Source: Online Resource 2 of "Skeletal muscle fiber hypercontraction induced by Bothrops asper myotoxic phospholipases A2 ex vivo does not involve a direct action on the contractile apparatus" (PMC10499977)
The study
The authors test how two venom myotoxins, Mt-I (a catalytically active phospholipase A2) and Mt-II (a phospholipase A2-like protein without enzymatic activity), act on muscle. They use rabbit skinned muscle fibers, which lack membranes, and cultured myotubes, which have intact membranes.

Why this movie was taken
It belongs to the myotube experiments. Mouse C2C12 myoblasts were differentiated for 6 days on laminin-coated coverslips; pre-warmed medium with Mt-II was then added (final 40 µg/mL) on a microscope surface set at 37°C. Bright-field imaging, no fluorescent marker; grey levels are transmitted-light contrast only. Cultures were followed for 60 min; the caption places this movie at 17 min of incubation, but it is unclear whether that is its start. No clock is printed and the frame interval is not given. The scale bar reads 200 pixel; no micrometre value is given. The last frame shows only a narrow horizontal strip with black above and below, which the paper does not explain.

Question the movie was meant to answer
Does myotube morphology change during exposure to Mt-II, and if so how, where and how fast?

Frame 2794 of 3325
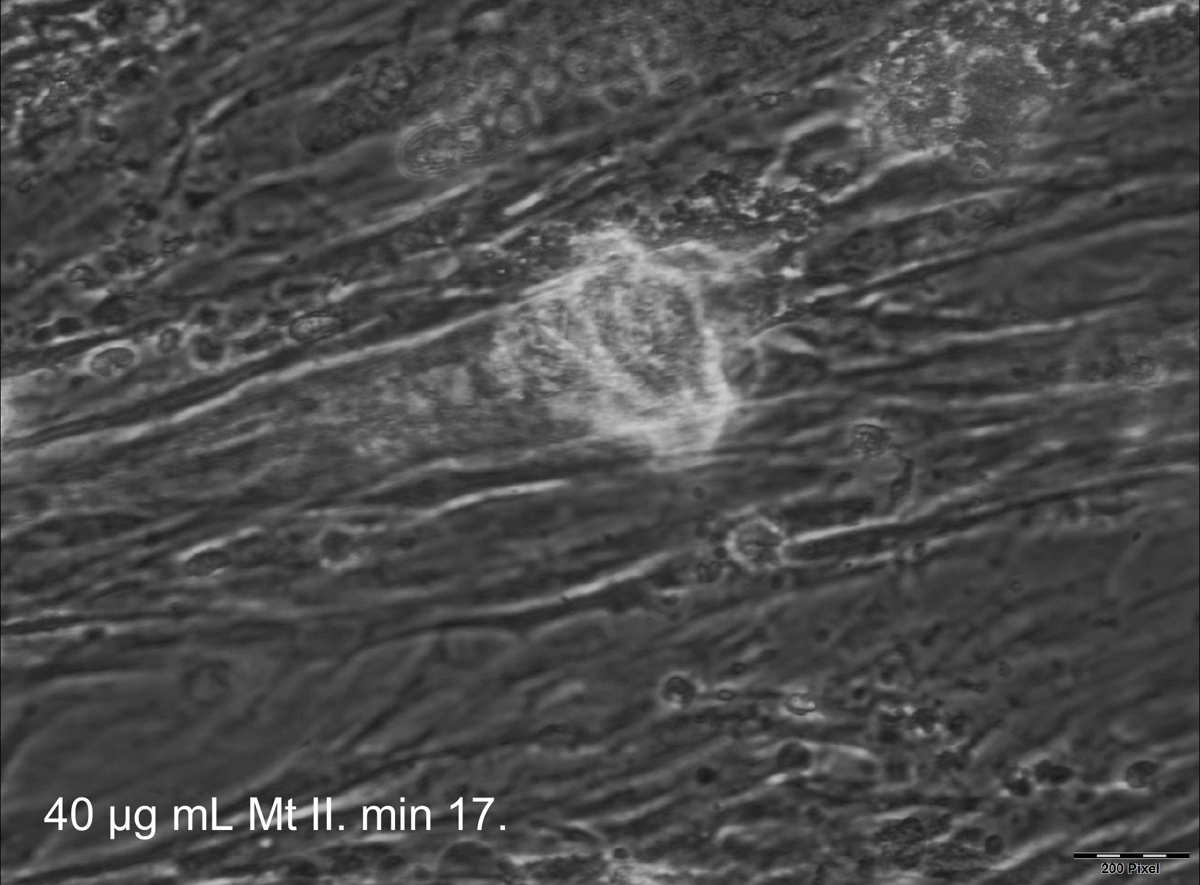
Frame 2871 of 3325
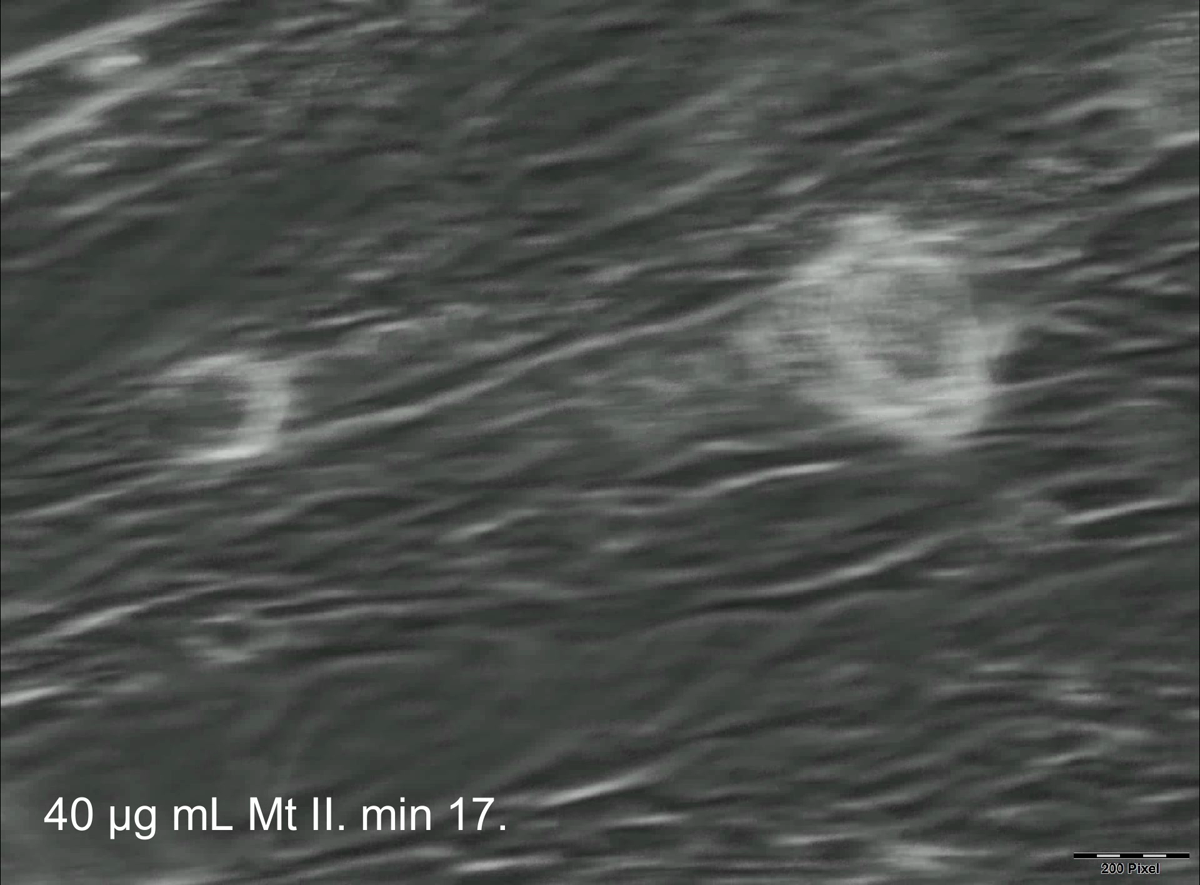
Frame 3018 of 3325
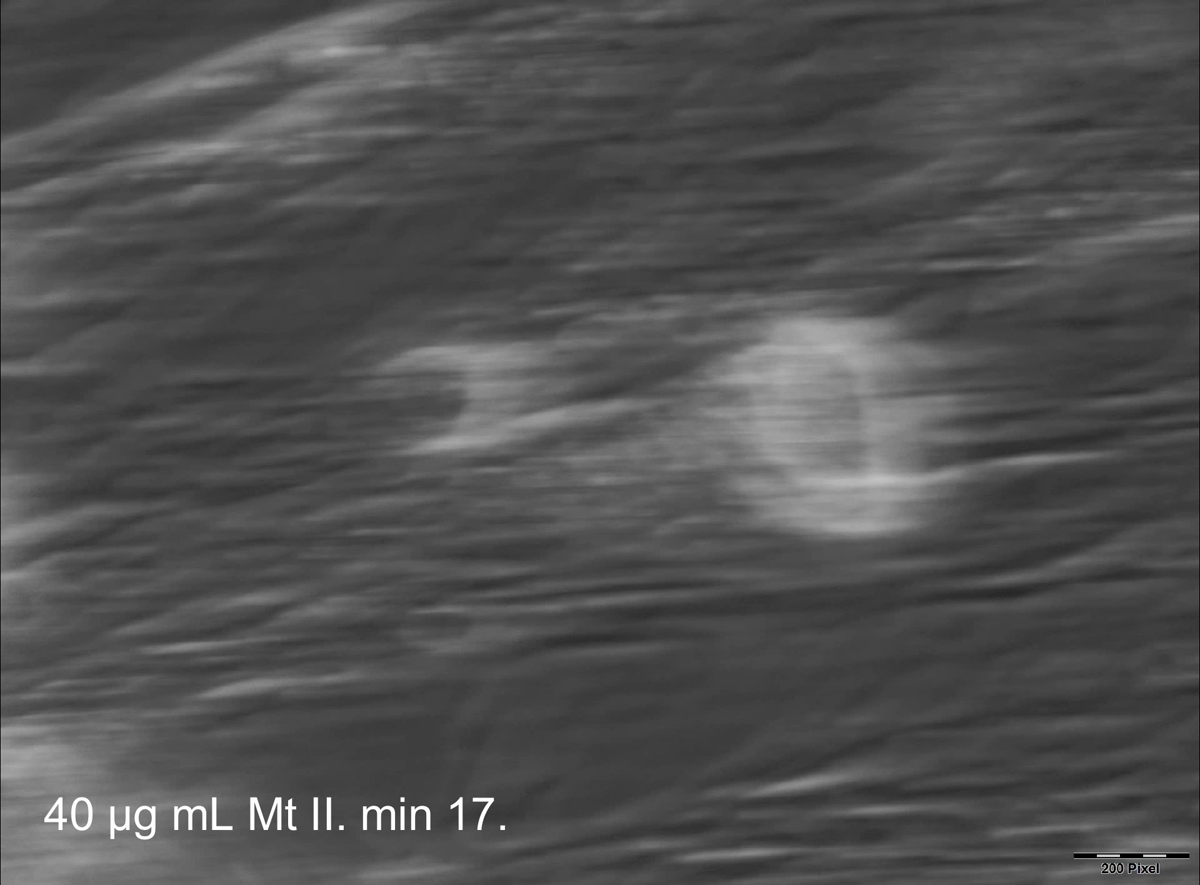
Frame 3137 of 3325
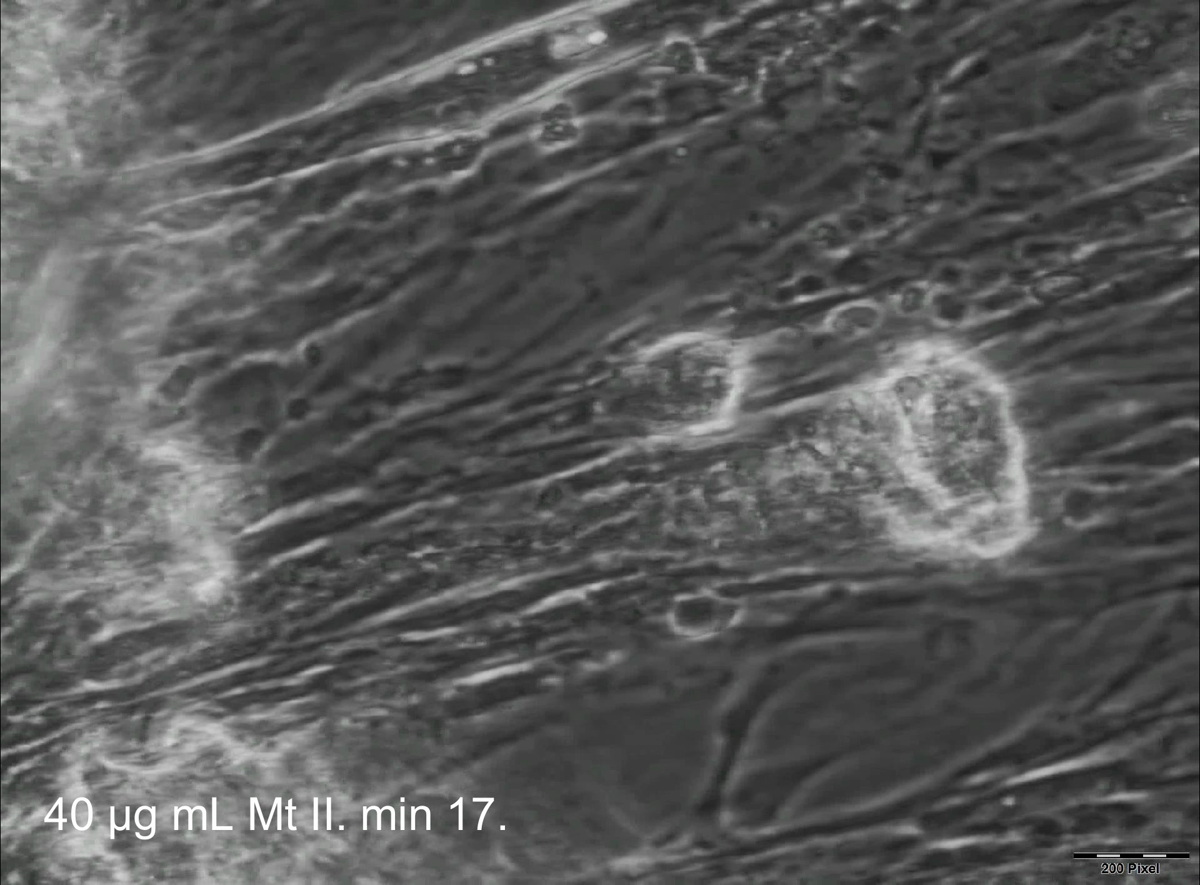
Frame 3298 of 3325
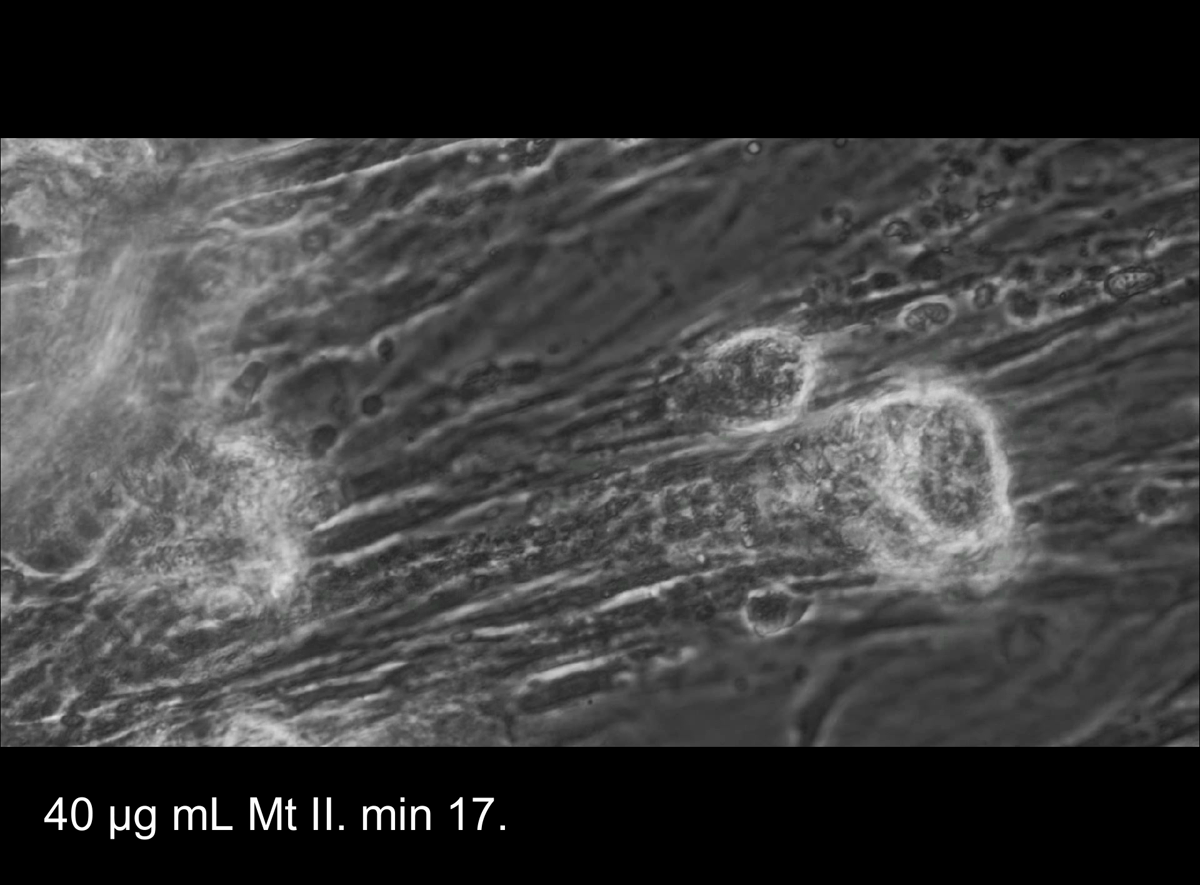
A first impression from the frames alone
A stalled contraction clump reverses direction: slow yield, abrupt slip, decaying recoil, then renewed creep. The clump first travelled away from the dense clumps and stalled. Its gap to the fixed bright-rimmed cell then shrinks between 2839, 2933 and 3028, and the clump ends almost beside that cell. The reversal shows that the stall was a balance between front anchorage and a tail under tension, not just finished shortening. The fast phase overlaps a view shift and is smeared. That the tail stored elastic tension or was still contracting is inference.

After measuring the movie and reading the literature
Poisoned muscle cell loses grip, springs back
In one of three moving masses of venom-treated muscle cells, the mass crept one way, stopped, lost its hold at that end and was pulled back along its own tail, quickly at first and then more slowly.

What cannot be tested comes first: there is one reversal, no toxin-free movie, no force or calcium record and no clock. Of three contracted masses seen to move in this movie, one reversed; the other two moved one way. Cause is therefore inferred.

In that one myotube, treated with Mt-II, a bright mass moves right along its lane, slows nearly to a halt, then turns round. The turn is real: neighbouring flat cells move 0-3 px in the tested parts of the return, while the mass travels about 500 px and ends beside the bright-rimmed cell. One of six control points did read -8 px earlier, in the stall, far less than the return.

Three phases are secure. A slow yield starts before the view moves. An abrupt slip reaches 10-14 px per frame, then the speed decays roughly exponentially. The slip overlaps stage movement, but the mass is streaked while its neighbours are sharp, so it was truly fast. The claimed renewed creep is not secure, since it follows a one-sample jump that could be skipped time or a second small slip.

What held the mass, and what pulled it? By eye, strands at its right face thin during the yield and are gone after the slip. The tail had lengthened on the way out, with its far part moving +49 px and its near part some +262 to +300 px. On the way back it shortened, with displacement rising from -16 px far from the mass to -83 px close to it. That fits a tail anchored further left and under tension, released when the right-hand hold failed. I put this at about 75%. The mass travels past where comparable material began, so return of that stretch alone is not enough; earlier tension or continued contraction must add. This movie cannot separate them.

Stage movement did not start the reversal. It may have triggered the final break: three earlier view shifts during the yield caused no slip, but the hold may have been stronger then.

The source paper reports hypercontraction with retraction along the long axis and cites this movie; its Fig. 6 shows only before and after, and it describes no reversal. The nearest known result opened is sudden recoil on adhesion failure in fibroblasts. What remains new is one tracked example in a toxin-treated myotube. For this cell, speed and direction reflect loss of hold as well as contraction.

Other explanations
1. Camera or stage shift: excluded by flat controls. About 2%.
2. Fluid drag started the reversal: about 8%. It began before the view moved. In 2797-2809 the view shift (-42 px) should drag the clump right; it went left at the rate it already had.
3. Stage motion triggered the final slip: open, about 30%, compatible with the main explanation. For: the slip overlaps the 112 px shift at 2959-2989, in the direction drag would act. Against: 0 of 3 earlier shifts of 40 px or more after 2773, one of 324 px, gave a slip. The hold may have been stronger then, so this does not exclude it.
4. Cut or dropped frames create the fast slip: about 7%, given the streaked clump in sharp surroundings. For the 3175-3181 step this stays open, about 50%.
5. The tail's active contraction alone, without front failure: about 15%. Disfavoured by loss of the front strands, which was judged by eye only. Tail shortening after the slip fits this rival too.

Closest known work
Nearest: PMC6414652 (opened, passages): fibroblasts stall while tension builds, then adhesion failure gives sudden recoil and the cell body is carried along. Same sequence; there the stretched matrix recoils, here the cell's own tail, in a toxin-treated myotube.
PMC10499977 (source, opened): same contraction and retraction; no reversal described.
PMC8484475 (opened, passages): Mt-II hypercontracts rat cardiomyocytes, blocked by a myosin inhibitor; nothing on loss of anchorage in the passages read.
PMC11047953 (opened, passages): forceful contraction can detach cultured muscle; no recoil kinetics in the passages read.
PMC4559901 (search abstract only, not opened): viscoelastic retraction of cut stress fibres.
Left as new: one tracked example of direction reversal in a hypercontracted myotube.

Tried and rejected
Corrected after the check: (a) I had said that the 12-20 px of late tail stretch was all there was to recoil; tracking from 1879 shows a far larger outbound lengthening, so that argument is withdrawn. (b) I had said that a separate lower-left clump jumped at 3175-3181. The dense clump moved 0 px; the jumping patches lie along this myotube's tail and may belong to it, so dropped time is not independently shown. The 721-727 jump is likewise within one mass and its tail, so an uneven time base is possible but not established.
Rejected: segmentation before 2065 switched objects. Tail tracking across 2995-3013 locked on to background. Adding linear creep to the decay hardly helped (AIC 76 against 77). The bright-rimmed cell and right-hand cell show up to 10 px of registration drift. No seconds or micrometres: no clock, bar in pixels. Searches found no matching report but cover only titles and abstracts of open papers.

